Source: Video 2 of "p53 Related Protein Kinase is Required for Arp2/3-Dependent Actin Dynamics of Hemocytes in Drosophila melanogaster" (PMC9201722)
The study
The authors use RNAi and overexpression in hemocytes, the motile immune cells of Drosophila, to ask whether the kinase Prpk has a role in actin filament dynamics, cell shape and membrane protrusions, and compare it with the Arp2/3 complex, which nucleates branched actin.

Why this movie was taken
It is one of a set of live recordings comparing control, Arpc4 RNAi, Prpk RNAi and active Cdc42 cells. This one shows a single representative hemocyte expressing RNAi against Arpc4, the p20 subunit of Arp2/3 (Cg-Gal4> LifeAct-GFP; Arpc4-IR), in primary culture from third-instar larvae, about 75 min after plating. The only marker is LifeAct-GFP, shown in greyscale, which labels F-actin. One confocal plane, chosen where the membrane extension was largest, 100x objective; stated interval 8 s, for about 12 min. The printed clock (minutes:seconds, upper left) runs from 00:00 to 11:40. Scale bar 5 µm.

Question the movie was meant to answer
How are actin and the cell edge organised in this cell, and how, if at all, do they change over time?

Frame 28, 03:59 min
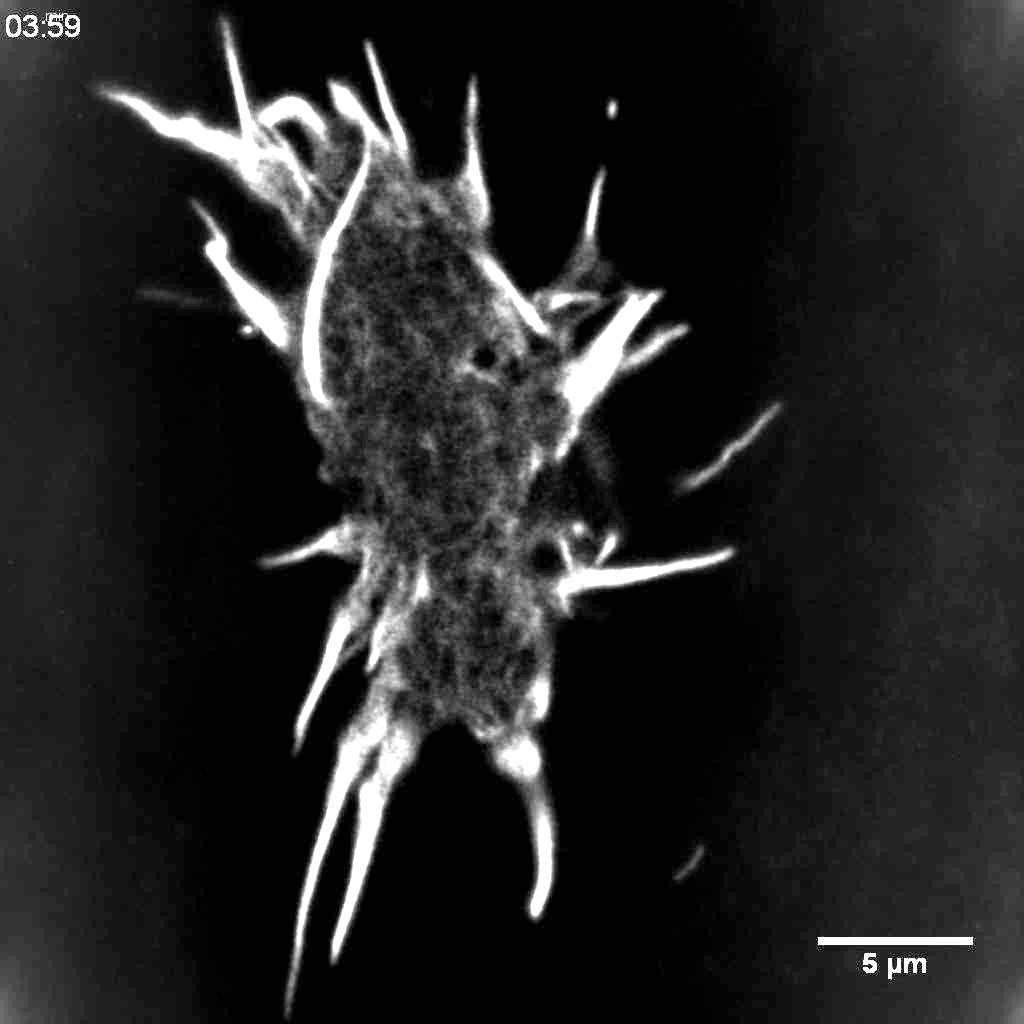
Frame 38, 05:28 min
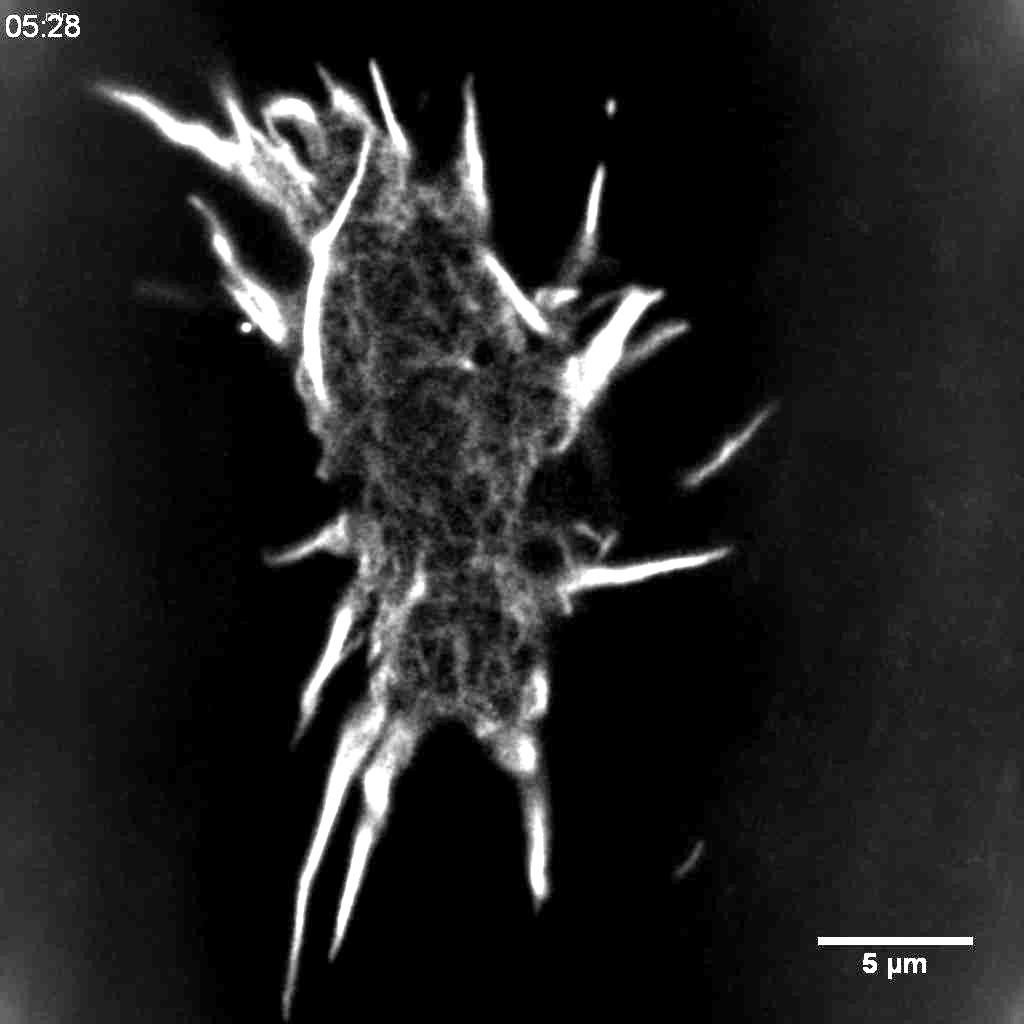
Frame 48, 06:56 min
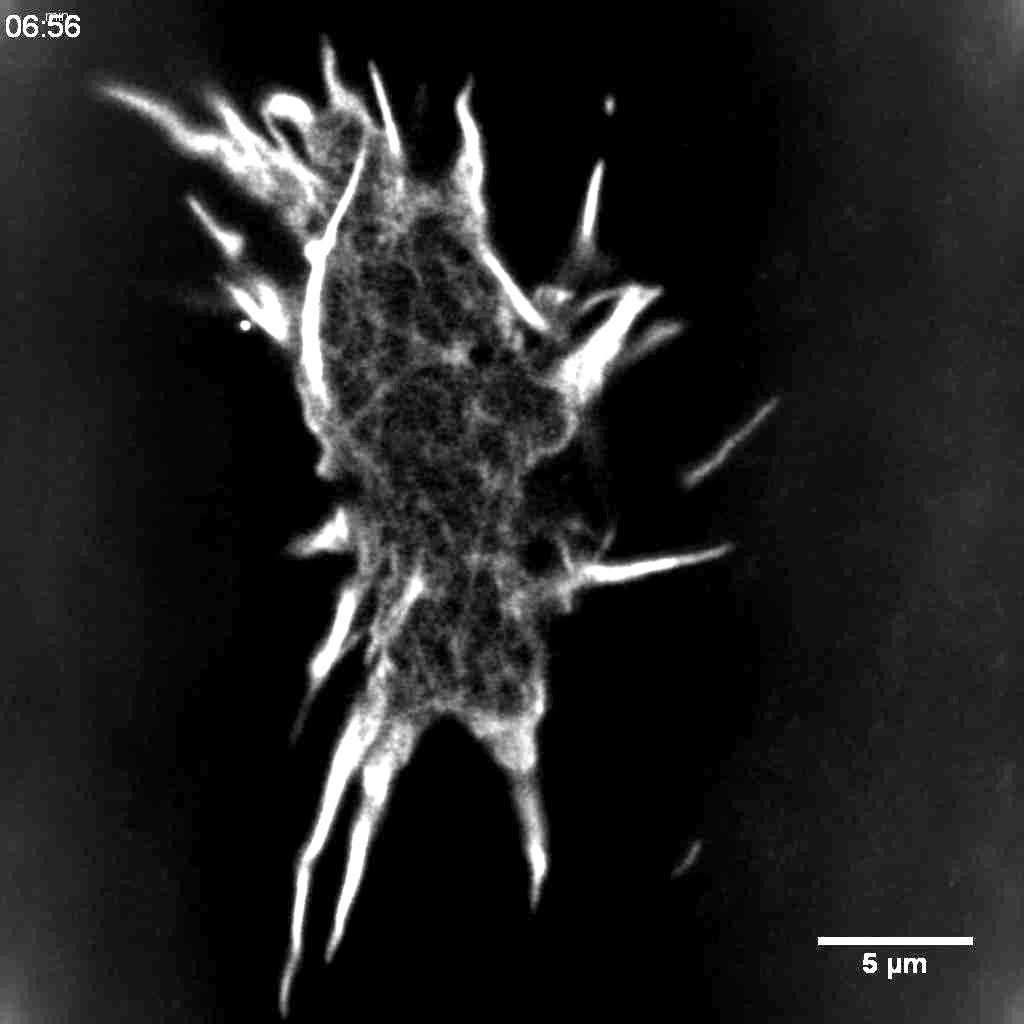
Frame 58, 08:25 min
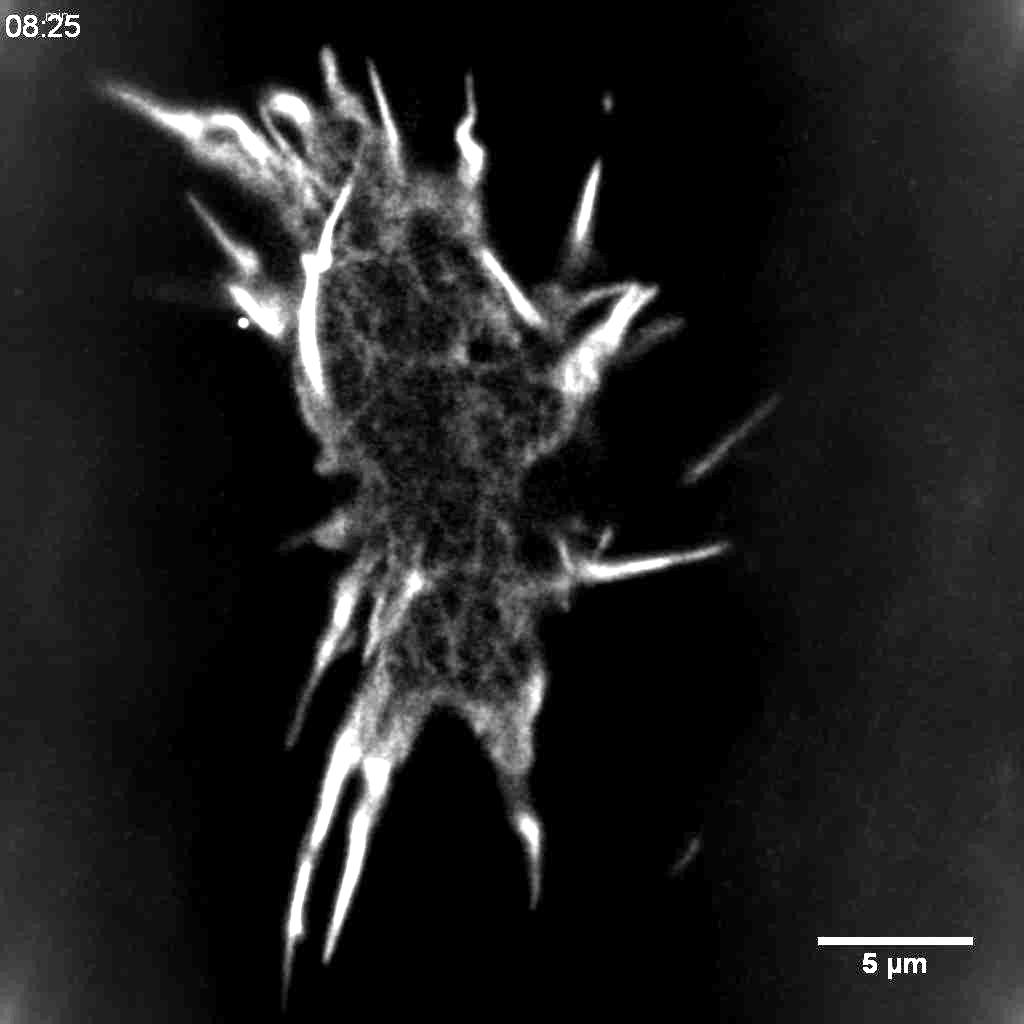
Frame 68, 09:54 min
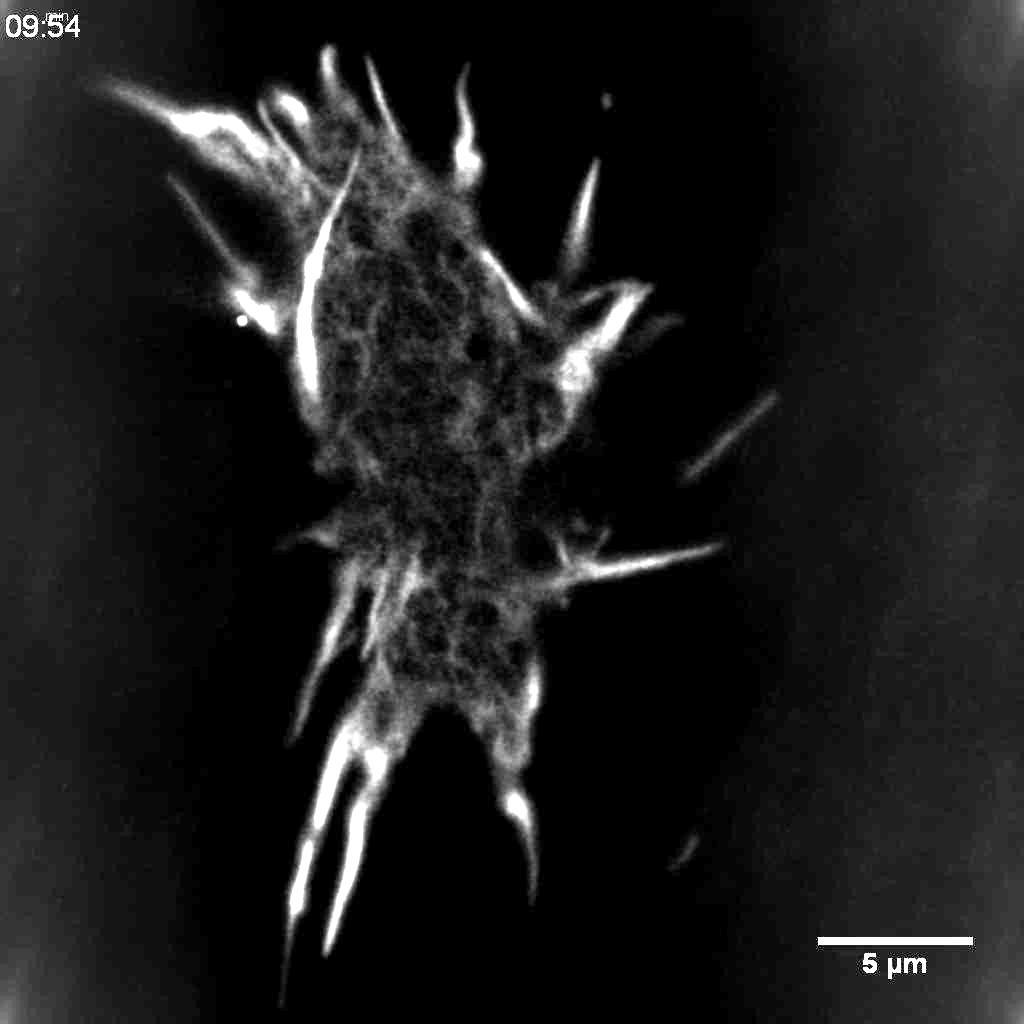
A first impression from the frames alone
A dense actin segment becomes an island inside the spike, then travels toward the body. The frames show the spike's F-actin thinning just beyond the basal bulb from about 03:59. By about 07:32 a dim stretch roughly 2 µm long separates the base from a bright distal segment. That segment then shortens, moves inward and reaches the base by about 11:00, while a thin shaft still reaches a nearly fixed tip. Simple withdrawal of a continuous bundle does not predict the loss of the inner part first. Inference: the segment is carried by a motor, by flow of the few remaining filaments, or by membrane, and not by a thick bundle hauled in from its root. The spike may thus be a sleeve in which bundle pieces move separately from the protrusion.

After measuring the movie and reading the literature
Actin bundle shrinks inward inside an anchored spike
In one fly immune cell with reduced Arp2/3, the thick actin bundle inside a spike draws back toward the cell and leaves a thin thread behind, but the apparent gap at its root may only be a part of the spike that lies outside the imaged plane.

Tests that could settle this claim cannot be run here: the movie has one plane, no membrane marker and no photomarked actin. The available indirect test came out against the special reading.

What is seen. Hemocytes lacking Arp2/3 carry thick actin spikes. In the reported spike a stretch beyond the basal bulb is dim for 43 frames, 26-68. The bright part outside shortens from 2.9 to 1.3 um between frames 49 and 52, by loss in place, then moves in and meets the base near frames 70-76. Its outer front travels at 0.55 um/min, leaving a sharp thread 0.27 um wide. An inward front leaving a thread appears in 4 of 6 kymographed spikes of this one cell. That part, retraction of a bundle from an anchored tip, is solid. It began at frame 1, and the visible tip also withdrew 1.4 um before stopping near frame 37.

What is doubtful. The claim needs a root emptied of actin. The gap keeps 0.26-0.66 of the bundle's signal and is mostly wider than the bundle, as an out-of-plane root would be. Spike H, whose outer part stays bright and does not retract, also loses its base (maximum 255 to 68) and partly regains it; spike C shows a gap that heals. The interior texture shows the plane changing. The focus measure tracks the gap in some windows (r -0.94, -0.79) but not in others (-0.02, -0.43), and frame-to-frame changes do not correlate, a weak test because frames are temporally smoothed. The segment's signal relative to the cell doubles late (72 to 160), so it is not a piece of constant content. In favour of a real break, the gap's border moves with the segment in A, and B's loose end hooks sideways, but B's clump fades on arrival. Gap plus travelling segment: 2 of 9 spikes here, 0 of 15 in the Prpk-IR cell; control and Cdc42 cells are not comparable. No second Arpc4-IR live movie exists.

The last frame's 'restored' spike is an equal blend of frames 78 and 1.

The paper's Figure 1D, Figure 2, Figure S1 and passages read do not report this. The nearest opened paper, PMC6689027, shows actin-linked patches moving inward and tethers left at filopodial tips. What remains new is the setting, in one cell. An isolated, separately carried bundle piece stays possible and unlikely.

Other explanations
(1) Root truly thinned or broken, outer piece then drawn in: 0.35. For: A's gap deepens to 0.15 and follows the segment; B shows a hooked free-looking end. Against: H and C; wide, non-empty gap; B's gap hardly moves (detector position 120 to 123) and its clump fades while merging, so B is not a clean case of an intact piece arriving. Carriage of a free piece by a motor or membrane is a subset, 0.08, with no direct evidence. (2) Bright segment is new assembly or refocusing at successive places: 0.1. For: its relative signal doubles late. Against: steady front and short constant length. (3) Bleaching, drift or frame blending alone: 0.03; blending shows only at the movie ends.
Focus test in full: gap versus interior texture, levels r -0.94 (frames 3-34), -0.02 (21-50), -0.43 (35-66), -0.79 (49-66); frame-to-frame changes 0.12, -0.24, -0.16, 0.16. The absent change correlation is weak evidence because frames are temporally smoothed; the texture measure does respond to artificial blur (0.279 to 0.195) but also follows biology.

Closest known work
Nearest, PMC6689027 (opened in passages): in HeLa filopodia actin-linked myosin X patches move centripetally (31 nm/s in bead-pulled controls, 84 nm/s after formin inhibition) by myosin II at the base, and a tether lacking F-actin can remain at the tip. Same: actin leaves an anchored tip and moves inward, a tether stays. Differs: formin inhibition or pulling, HeLa; here spontaneous, 6-13 nm/s, thick spikes of an Arp2/3-depleted hemocyte. Left as new: only this setting, in one cell; a root gap would be new but is not established. PMC9068697 (opened in passages): cofilin-rich, fascin-poor filopodial base in growth cones, where bundles kink or break; neurons, no travelling segment in the passages read. PMC8960877 (opened in passages): actin shaft moves inward and buckles inside a held filopodium; no isolated segment in the passages read. PMC2910478 and PMC7882613: seen in listings only.

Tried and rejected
Regrowth at frame 80: rejected, a blend with frame 1. Defocus as the cause of the outer thread: rejected by its sharp width. My earlier use of constant signal as evidence for transport: withdrawn. My earlier ranking of a broken root above an out-of-plane root: reversed after spikes H and C. Inner-edge values at frames 58 and 67 and gap-finder values after frame 66 were threshold failures and dropped; D's gap track is unreliable after about frame 69; F's front (r 0.77) and C's back-and-forth front are not counted. Detector gap in I lies near the tip, where the line leaves the spike, and is not counted as an event. Searches on moving actin pieces in retracting filopodia listed no direct match.

